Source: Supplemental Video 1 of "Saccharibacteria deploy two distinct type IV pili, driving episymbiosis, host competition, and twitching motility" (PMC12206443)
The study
Nanosynbacter lyticus strain TM7x is an ultrasmall bacterium that lives on the surface of a larger bacterial host, Schaalia odontolytica strain XH001. The authors delete pilus genes in TM7x and test effects on host-binding, movement, DNA uptake and competition with other Saccharibacteria.

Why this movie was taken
It is the example recording for the surface motility assay. An overnight coculture of TM7x and host was placed on a 0.8% agar pad, inverted onto a glass-bottom dish and filmed by phase contrast without oxygen. There is one grey panel and no fluorescent marker. The blue and green marks are drawn on the images; they are probably paths of individual cells traced in Fiji, as in the methods. The genotype is not stated for this file (probably wild type). The methods give one image every 3 s for 3 min, but the file has 90 frames, so its real timing is unsure. No clock or scale bar is visible.

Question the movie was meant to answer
Do TM7x cells change position on the agar surface over time, and if so, in what manner?

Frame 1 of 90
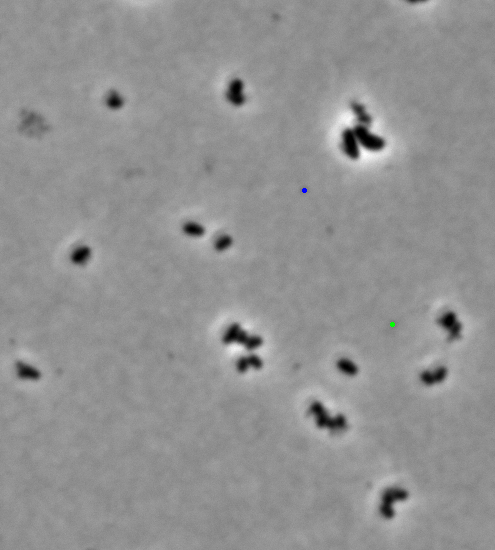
This coculture pairs a large actinomycete host, *Schaalia odontolytica* XH001, with TM7x, an ultrasmall episymbiont only a few hundred nanometres across. TM7x has a reduced genome and depends on the host surface for nutrients and growth, so a daughter cell that detaches must find another host. Type 4 pili could help it do so. In other bacteria, motor ATPases extend these filaments from pilin subunits, the filament sticks to a surface, and its retraction drags the cell forward in short, irregular pulls called twitching. The assay asks whether TM7x crosses agar this way.

At the start, host cells lie scattered as phase-dense short rods, singly or in bent and V-shaped groups, as expected when actinomycete daughters stay joined after division. Two rods lying together in one cluster are about half again as long as the single hosts but only slightly thicker, so they are probably hosts further through the cell cycle. Several tiny, faint specks lie in the open agar between hosts, and these are probably free TM7x, though debris could look alike. Small knobs on hosts might be attached symbionts, but shape alone cannot settle this. Two drawn marks sit away from any host, probably at the starting positions of tracked TM7x cells, which they cover. One frame cannot show motion; the hosts will serve as references for separating active travel from drift.

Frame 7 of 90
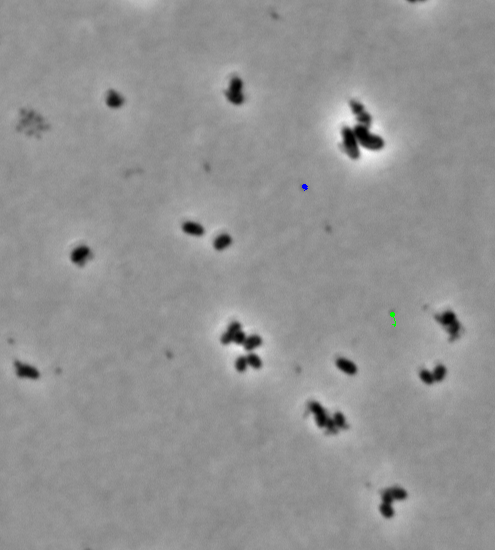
One of the tracked cells, presumably TM7x, now makes a short, abrupt move after sitting almost still. The cell nearer the right-hand hosts barely shifts through frame 5, starts to move in frame 6, then covers nearly half a host length by frame 7. The hosts shift together by far less, so drift cannot explain the step. Pause then jump is what a pilus would give if it stuck to the agar and then retracted, but a cell freed from a weak attachment and carried by diffusion or local fluid could also make one such step. The second tracked cell only jitters, with a small net shift away from its start.

Most unmarked specks stay in place relative to the hosts, so they are either immobile TM7x or debris. Sharper focus, rather than growth, makes host joints and small surface knobs clearer. It also resolves the faint patch at the left into many tiny grains, perhaps clumped TM7x or the remains of a lysed host.

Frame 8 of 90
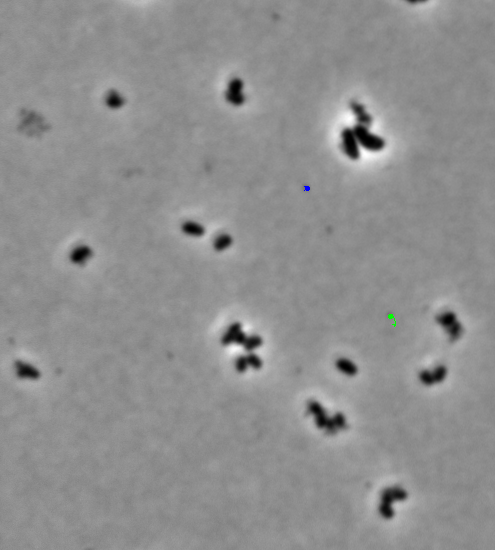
The tracked TM7x cell that jumped in the last interval does not keep going. It shifts by only about a tenth of a host length, sideways and slightly back, so its path now bends. Steady flow along its earlier course would have carried it onward. A stop and turn fits a pilus finishing its pull, with another filament or the release of tension then shifting the cell, but a loosely held cell jostled by Brownian motion could do the same.

The second tracked cell makes a similarly small shift in a different direction, much larger than the shift of the hosts. The two cells are therefore not being swept together, though steps this small are close to tracking jitter.

Hosts and unmarked specks otherwise hold their positions. The specks, host knobs and grainy patch fade together as focus softens, so nothing here indicates detachment or lysis.

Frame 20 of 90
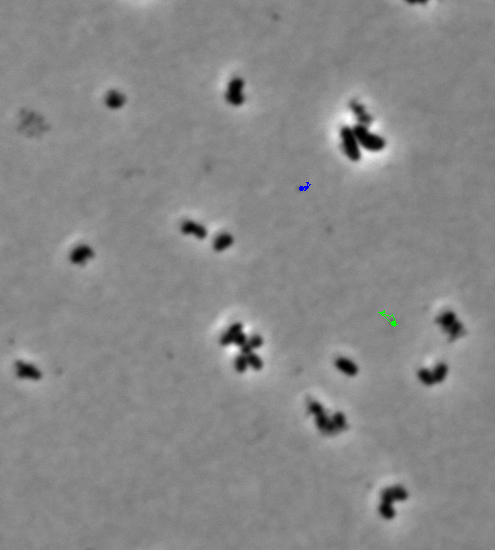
The TM7x cell near the right-hand hosts goes out and comes back, ending almost where it began. The halt at frame 8 was only brief: in frame 9 the cell jumps another half host length away from those hosts, and it lingers there through frame 12. In two steps, by frames 13 and 14, it crosses about two-thirds of a host length back to its starting area, where it only jitters through frame 20. Steady flow would not bring it back. A pilus still stuck near the original site could have reeled it in, but a cell on a slack, passive tether, jostled by Brownian motion, could also return and re-stick.

The second tracked cell makes small moves in changing directions, then shifts about a quarter of a host length in frame 19. Hosts and most unmarked specks hold position, so these movements belong to individual cells. So far both cells wander locally, with little net travel and no contact with a host.

The hosts are alive and changing: one straight rod kinks at its middle between frames 8 and 10, probably as daughters hinge apart at a finished septum, and the V-shaped pair on the right lengthens slightly.

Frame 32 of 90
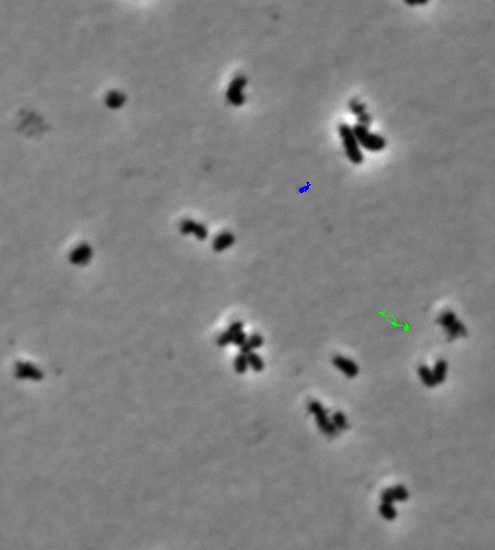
The TM7x cell near the right-hand hosts now leaves its starting area on the other side. It stays parked through frame 25, then in frame 26 jumps about half a host length toward those hosts and stays there, jittering, through frame 32. It has now stopped on both sides of its origin, over a span slightly longer than a host cell. This weakens the earlier idea of one anchor at the origin reeling it back, though a long slack tether could still allow it. Long rests between abrupt moves in different directions fit pili gripping the agar at different points, but repeated release and re-sticking of a passive cell would look similar. One step toward hosts is not evidence of sensing them, and the cell has not reached one.

The second tracked cell shuttles instead: its quarter-length shift reverses by frame 21, then recurs by frame 28. That suggests wobble about an attachment, or weak opposing pulls. Hosts and most unmarked specks stay put, so drift explains neither pattern. Many hosts are nevertheless elongating where they lie: the arms of the right-hand V are visibly longer by frame 32, and the longer rod in the paired cluster has extended.

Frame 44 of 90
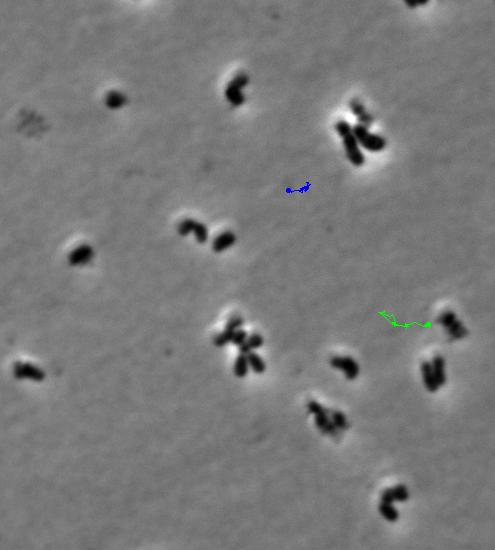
The tracked TM7x cell near the right-hand hosts now makes real net progress. It rests through frame 34, moves toward those hosts by frame 36 and again by frame 38, nearly a host length in all, then stays close to one without clear contact. The second tracked cell moves about half a host length the opposite way by frame 38 and also stops. Opposite moves argue against flow, and new resting sites fit pilus pulls better than wobble about one anchor, so my "little net travel" no longer holds. Release and re-sticking remains possible, and this approach does not show host sensing.

The hosts change too: a straight rod bends by frame 44, and the V-shaped pair on the right lengthens and narrows its angle. This is probably growth with bending at new septa, as in the snapping division of other actinobacteria, although focus may exaggerate it. Such growth would be surprising in about 36 s, so frames may be farther apart than 3 s, and each apparent jump could combine several smaller pulls.

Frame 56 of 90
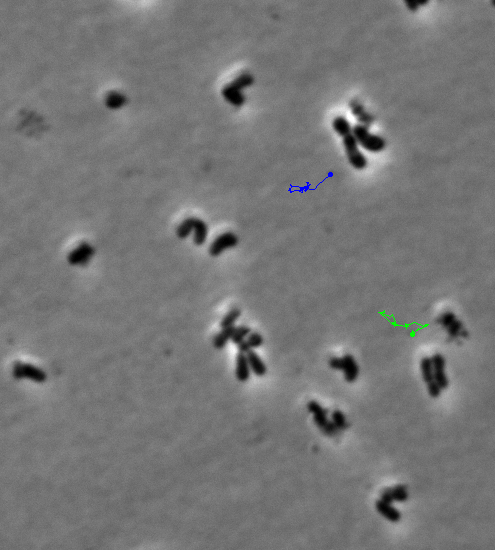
Both tracked TM7x cells reverse course, so neither keeps a fixed heading. The cell near the right-hand hosts backs away by more than half a host length by frame 48, then rests through frame 56. Being close to a host was not enough to hold it, which weakens any idea of directed approach. The second cell lingers through frame 51, returns to its starting area by frame 52, and by frame 56 has passed it, ending within about a host length of the long rod. Rest, reversal and a new resting place suit pili gripping different points, but passive release and re-sticking remains possible.

An unmarked speck does something similar: it appears at the edge of the lower knobby host cluster in frame 53, then in frame 56 jumps about a third of a host length into open agar. This could be a TM7x cell leaving its host, though debris or a cell coming from another focal plane would look alike.

Hosts keep growing: the upper bent host opens into a longer-armed V, the right-hand pair lengthens, and the long rod shows clearer constrictions, probably division sites. This strengthens the case for frames well over 3 s apart, so each drawn step may hide many smaller moves.

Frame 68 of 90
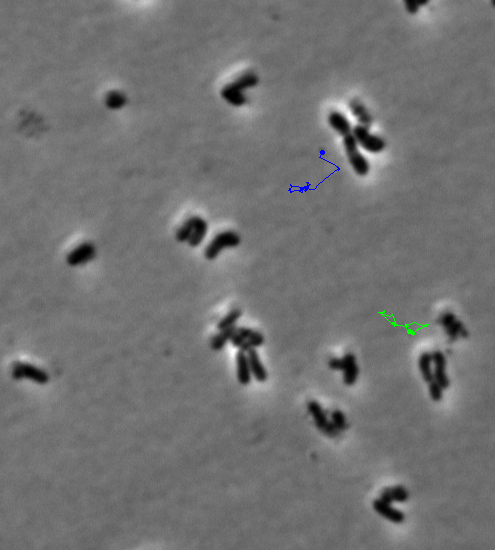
The second tracked TM7x cell comes near a host and leaves again, much as the first cell did. By frame 57 it has moved closer to the end of the long rod, leaving a gap of about half a host length, and it rests there through frame 65. It then turns sharply and by frame 68 has travelled roughly three-quarters of a host length, back into open agar beside the rod. The rod elongates far less than this, so being pushed by host growth cannot explain the step. A newly gripping pilus pulling along a different line would, but release and re-sticking could too. Two approaches without capture suggest that nearness alone does not secure binding. The first cell only jitters in place, so the cells move independently.

An unmarked cell may be changing hosts. A dark knob on the knobby right-hand host, clear in frames 64–66, shrinks in frame 67 as a speck appears beside it, and by frame 68 a speck lies in the gap, close to the neighbouring V-shaped pair. It is probably a TM7x cell detaching and crossing, though a speck drifting through could coincide.

Hosts keep growing: the long rod extends, the arched host's arms fold together, and the right-hand pair lengthens.

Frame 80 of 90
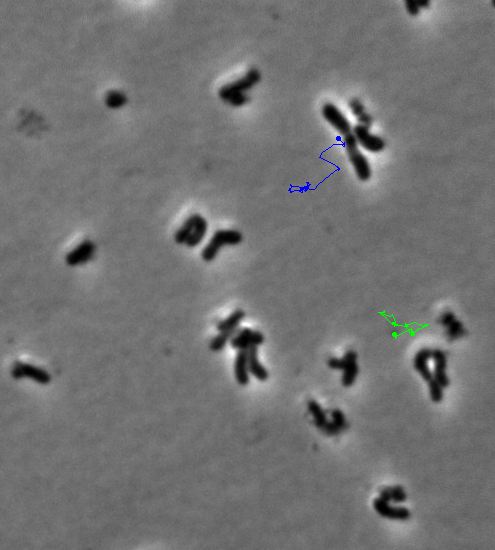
The second tracked TM7x cell now makes its first apparent contact with a host. By frame 70 it has turned back toward the long rod, and in frame 71 it reaches the flank of the rod's narrow middle, probably a division site, where it stays through frame 79. In frame 80 it shifts about a quarter of a host length, off the narrow middle and into the small gap beside the rod's other half. Pilus pulls and a loose, reversible attachment would explain both the stay and the shift, but chance collision and release would too. The mark and the rod's bright halo hide the cell here, so binding is not proven.

The first cell stays near its resting place through frame 77, then jumps about half a host length away from the right-hand hosts in frame 78 and stops, again independently.

The unmarked speck seen between the right-hand hosts is gone from the gap in frame 69, and a small bump now sits on the nearest corner of the bowed pair, still visible around frame 74. This suggests a TM7x cell landing on a new host, though one speck cannot prove it.

Hosts keep growing: the long rod lengthens, and the right-hand pair bows apart while staying joined at its ends, as if elongating cells buckle where daughters remain attached.

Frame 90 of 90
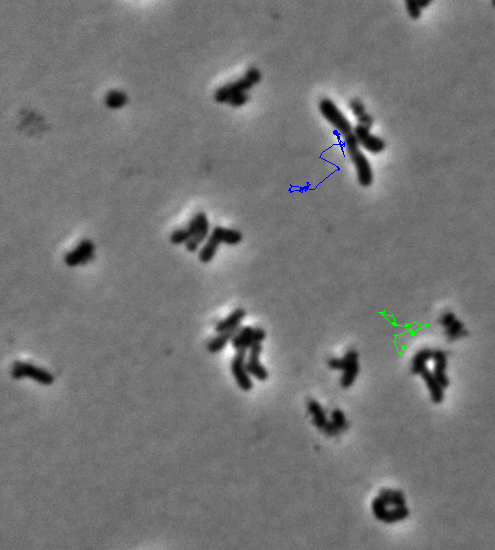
The TM7x cell near the right-hand hosts ends as it began, with rests between short moves. It is still through frame 84, then by frame 87 travels over half a host length in a new direction and stops near the looped host pair. By frame 90 it has shifted slightly, without clear contact.

The second cell's path stays beside the long rod, then records a trip along it of about three-quarters of a host length and straight back, between frames 88 and 90. A tethered cell released and reeled back could do this, but no cell can be made out at the mark in the rod's bright halo, so a tracking error is at least as likely.

Hosts remodel too: a C-shaped group, its gap already narrowing, closes into a ring by frame 85, and the arched host's arm swings outward between frames 86 and 89, probably as stressed septal joints give way.

So both tracked cells relocate independently, in intermittent, reversing steps consistent with twitching. Without a pilus mutant or visible filaments, passive release and re-sticking remains possible.

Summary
TM7x depends on a host cell, so a detached symbiont needs a way to reach one. Two tracked cells, presumably TM7x, move across the agar in rests, abrupt steps and reversals. Retraction of type 4 pili could drive this, but no pilus is visible. The cell near the right-hand hosts goes out and back by frame 14, crosses its origin by frame 26, nears a host by frame 38 and retreats by frame 48. It ends little more than a host length from its start. The second cell shuttles locally until about frame 53, then ranges farther. Its path touches the long rod at frames 71–79 and finishes beside it, about three host lengths from its origin, although the cell itself cannot be made out there. Two unmarked specks also move: one leaves the edge of the lower knobby cluster by frame 56, and one seems to pass from a knobby host to the neighbouring pair at frames 66–69.

Meanwhile many hosts elongate, fold and bend at their joints, and one group closes into a ring by frame 85. The long rod roughly triples in length, far too much for 4.5 min, so the frames are probably much more than 3 s apart.

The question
Both tracked cells change position, and they do so intermittently, independently and with frequent reversals. The hosts and most unmarked specks stay nearly fixed, so drift cannot explain it. Frames 5–14, 26, 36–48 and 54–71 show this best.

The movie answers the question partly. Movement is clear, and its manner is consistent with twitching, but Brownian motion between release and re-sticking could look similar. The marks largely hide the cells, only two are followed, and real speeds cannot be given without reliable timing. Movement toward hosts is not shown to be directed. Nothing here tests whether pili are needed; that takes pilus mutants filmed the same way.

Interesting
Host growth is uneven. The long rod triples and an ordinary single rod grows 2.8-fold, while the rod touching the long one and several knobby hosts barely elongate and a rounded cell grows only about 1.4-fold. Attached TM7x could be slowing some hosts; in another Saccharibacteria pair, epibiont growth and host growth were inversely related (PMC10633639). Some slow cells may instead be dormant. The difference is clear; its cause is a guess. Time-lapse of labelled TM7x, with host-only controls, would test this.

Host groups fold at their joints, giving Vs, loops and a ring. Other actinobacteria separate by fast mechanical snapping that leaves daughters hinged in a V (PMC4999543), and these hosts may do likewise. I am fairly confident of the folding, less of the mechanism. Fluorescent D-amino acids and faster imaging would show where wall grows and whether joints snap.

At frames 64–69 a knob on one host disappears, a speck crosses the gap, and a bump appears on the next host. This could be TM7x changing hosts, the step that pili are thought to help, but confidence is moderate because the speck is unlabelled and seen free in only two frames. The second tracked cell's pause at the long rod's narrow middle could be another contact, with low confidence. Following many labelled TM7x through detachment and first contact, with septa labelled, would show how often transfer succeeds and whether division sites are preferred.

